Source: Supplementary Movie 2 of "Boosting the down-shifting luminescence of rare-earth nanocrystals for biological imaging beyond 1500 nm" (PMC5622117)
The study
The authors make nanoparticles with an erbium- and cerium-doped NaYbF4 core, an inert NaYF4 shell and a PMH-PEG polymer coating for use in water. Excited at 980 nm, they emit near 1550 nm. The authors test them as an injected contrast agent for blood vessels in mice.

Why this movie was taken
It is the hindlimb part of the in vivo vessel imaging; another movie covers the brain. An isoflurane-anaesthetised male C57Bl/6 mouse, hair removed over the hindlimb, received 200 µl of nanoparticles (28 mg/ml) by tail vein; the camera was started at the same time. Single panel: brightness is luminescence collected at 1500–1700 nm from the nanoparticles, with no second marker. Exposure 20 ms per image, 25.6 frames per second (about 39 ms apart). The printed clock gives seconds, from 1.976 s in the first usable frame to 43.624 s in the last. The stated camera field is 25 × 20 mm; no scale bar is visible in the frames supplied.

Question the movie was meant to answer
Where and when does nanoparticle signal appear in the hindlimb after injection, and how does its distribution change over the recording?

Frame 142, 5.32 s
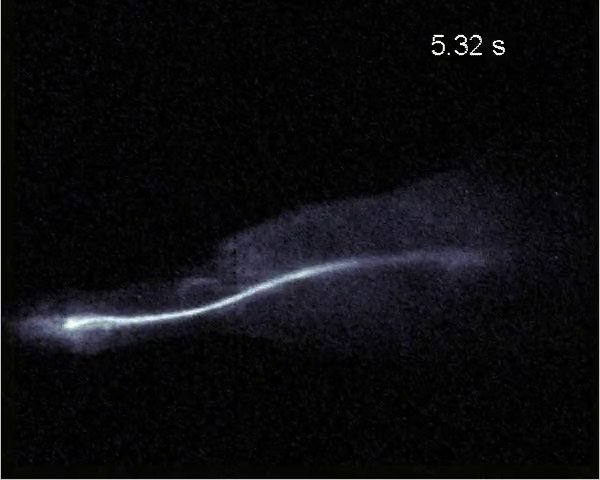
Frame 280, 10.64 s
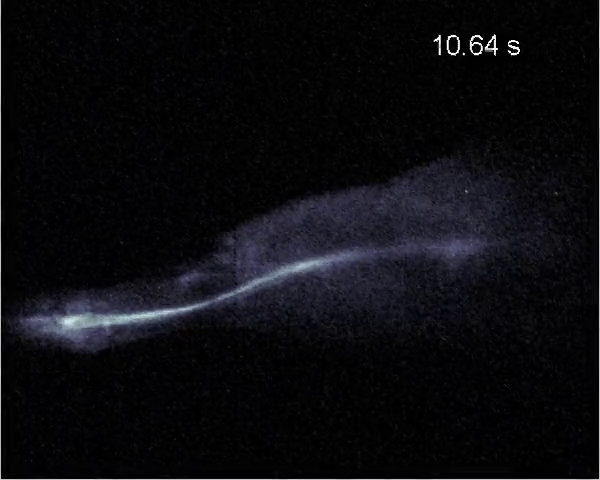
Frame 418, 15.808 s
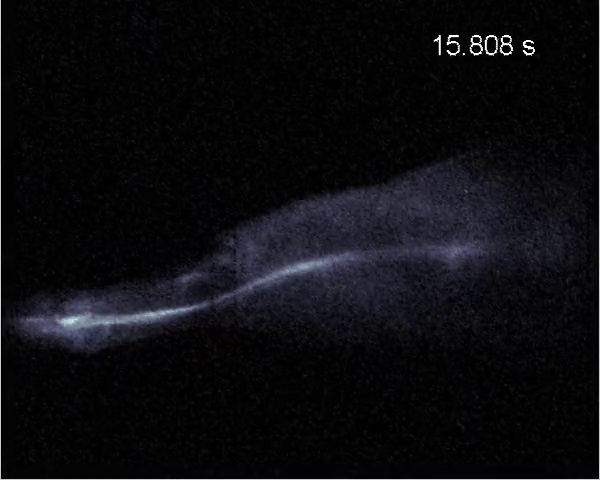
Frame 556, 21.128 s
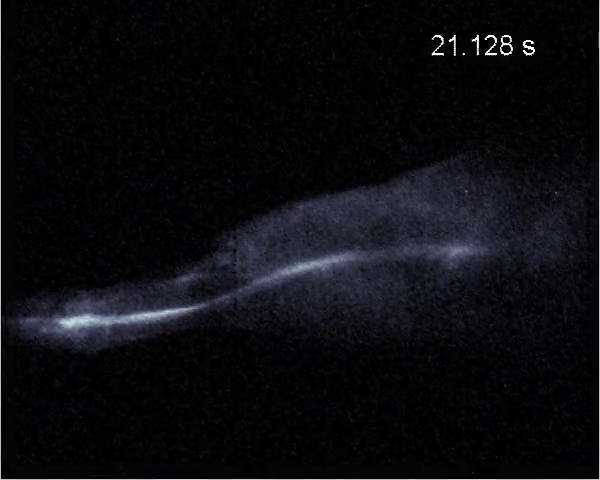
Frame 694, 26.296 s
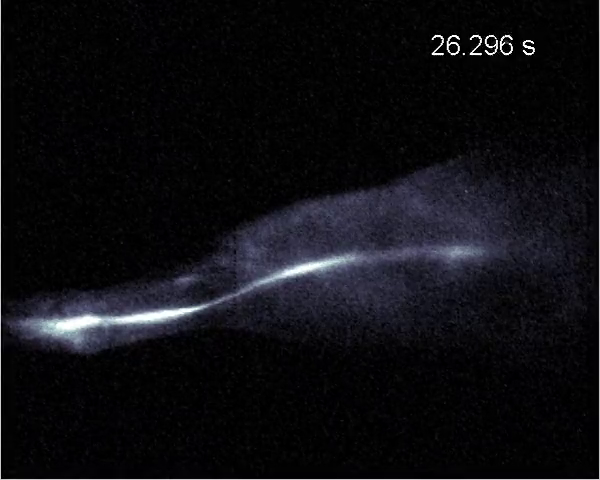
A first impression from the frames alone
A line that filled continuously in the first pass later breaks into bright spindles separated by a dim knee stretch. Seen: at about 3.1-3.4 s the line is bright and continuous through the knee. By 15-21 s the knee stretch is thin and dim while the lower leg and mid-course remain broad and bright. Inference: the first pass acts as a built-in calibration. If depth alone dimmed the knee, it should have been dim then too, so depth is weakened as the sole explanation. The later pattern needs a second vessel overlapping the line on both sides of the knee, local narrowing of the artery at the knee, or a posture change. The knee fade starts before the 9.4-9.6 s swing, so posture cannot be the whole cause.

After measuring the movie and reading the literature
Knee dims while neighbouring vessel stretches stay bright
In one mouse leg, the glowing line over the knee faded to under a third after the first pulse of tracer while the line on either side stayed much brighter, probably because other, slower-emptying blood lies over the neighbouring stretches, although a brief narrowing of the artery at the knee is not ruled out.

The fade is real, in one leg of one mouse. The cause is not settled, and one test went against the simplest account: knee brightness, treated as arterial supply, predicts tissue brightness in only 1 of 4 regions.

What is seen: tracer lights the line from thigh to ankle, and the first-pass line is bright and unbroken. The knee then carries 0.78 of the shin's light and 1.39 times the mid-course's. By 20 s these are 0.31 and 0.43. The ratios fall in 4 of 4 stretches when the leg is still, so movement is not the whole cause, though part of the knee/mid-course change coincides with the first shift. Background is stable and the line is unclipped in the late window. The first reader's 'thin' is not supported: the knee dims without narrowing.

What is inferred: the artery's bolus leaves, and slower blood over the shin and mid-course keeps those stretches bright. Between frames 170 and 250 all 24 positions lose brightness. Later 6 of 6 shin bins rise while 4 of 4 knee bins fall. The next rise is far larger at the shin and mid-course than at the knee, and a late-growing component is weak in all 4 knee bins. Against this, two components leave 12% of the variation and a third halves it; a shoulder also appears at the knee. No second vessel is resolved and none is shown to be a vein. I put overlap at about 60%.

A brief narrowing at the knee would explain why tissue stays bright while the knee fades, and why the foot brightens after the knee recovers. The shared early loss does not need it. The movie cannot measure calibre. I raise this to about 25%, counting cases mixed with overlap.

The paper does not plot the fade in what I read. Its only figure of this experiment, Supplementary Fig. 14, draws a vein beside the artery. That panel is not safe support: raw PCA of frames 51-131 gives a similar pair, and a frozen leg that is merely moved reproduces it with correlation 0.96. Over 13 windows, the pair is strong in 8 raw and 0 registered, but 3 registered windows keep weaker lobes, and 3 windows after the shift show the pair raw. So movement can create the pattern; a real parallel vessel is not excluded, and the authors' window is unknown.

Kinetic separation of hindlimb vessels is known. New here is one measured case and a caution. Registered raw frames or ultrasound of the knee vessels would decide.

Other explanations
Temporary narrowing of the artery at the knee, relaxing near 34-38 s: about 25% (raised after the tissue test). For: knee light is too low to account for tissue brightness in 3 of 4 regions; tissue is flat while the knee halves, and the foot surges later (145.7 to 245.0, frames 951-1101). Against: the 170-250 decline is shared by 24 of 24 positions, so no local cause is needed then. Width is at the blur limit and decides nothing. A mixture of both is possible.
Leg movement: about 10% as a main cause of the total change, mostly for knee/mid-course across the first shift; it cannot explain the fall in 4 of 4 fixed-pose windows.
Display, clipping or rescaling: under 5%. Background stable, no clipping at 500-550. A dark column near x=225 is fixed; the fade spans x about 205-265.
Depth alone: unlikely, since the knee was bright in the first pass at the same place.

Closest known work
Nearest: PMC5622117 (source, opened): same leg and movie, artery and vein assigned by PCA. Left as new: only the measured knee fade and the movement caution for its PCA panel.
PMC8581431 (opened by keyword): Er nanoprobe NIR-IIb hindlimb imaging, normal and ligated; no fading knee stretch in an unligated leg in the passages read.
PMC7303218 (opened by keyword): NIR-II dye, clip-induced hindlimb ischaemia and reperfusion; slower frame rate.
PMC2626246 (opened by keyword): ICG time series in mouse hindlimb separates large vessels from microvessels by kinetics, with a peak near 20 s then decay; same principle, no artery/vein overlap along one line.
PMC12840297 (abstract opening only): movement distorts fluorescence perfusion measurement. PMC3595196 not available.

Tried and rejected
Fixed-window Gaussian fits: blurred by the leg shifts, replaced by per-frame peak following. Width as a narrowing test: blur-limited. Third-rise half-times for flow direction: shin saturated. The flat third rise as evidence against constriction: downgraded because two of the mid-course bins are over 50% clipped. Knee trace as the arterial input for tissue: failed in 3 of 4 regions. Supplementary Fig. 14a as independent proof of a vein: not used, since movement alone can make the pair. My earlier claim that registration always removes the pair was too strong: 3 of 13 registered windows keep 70-78% of columns in PC3. Searches for knee or saphenous vasospasm in mouse NIR imaging found no match.

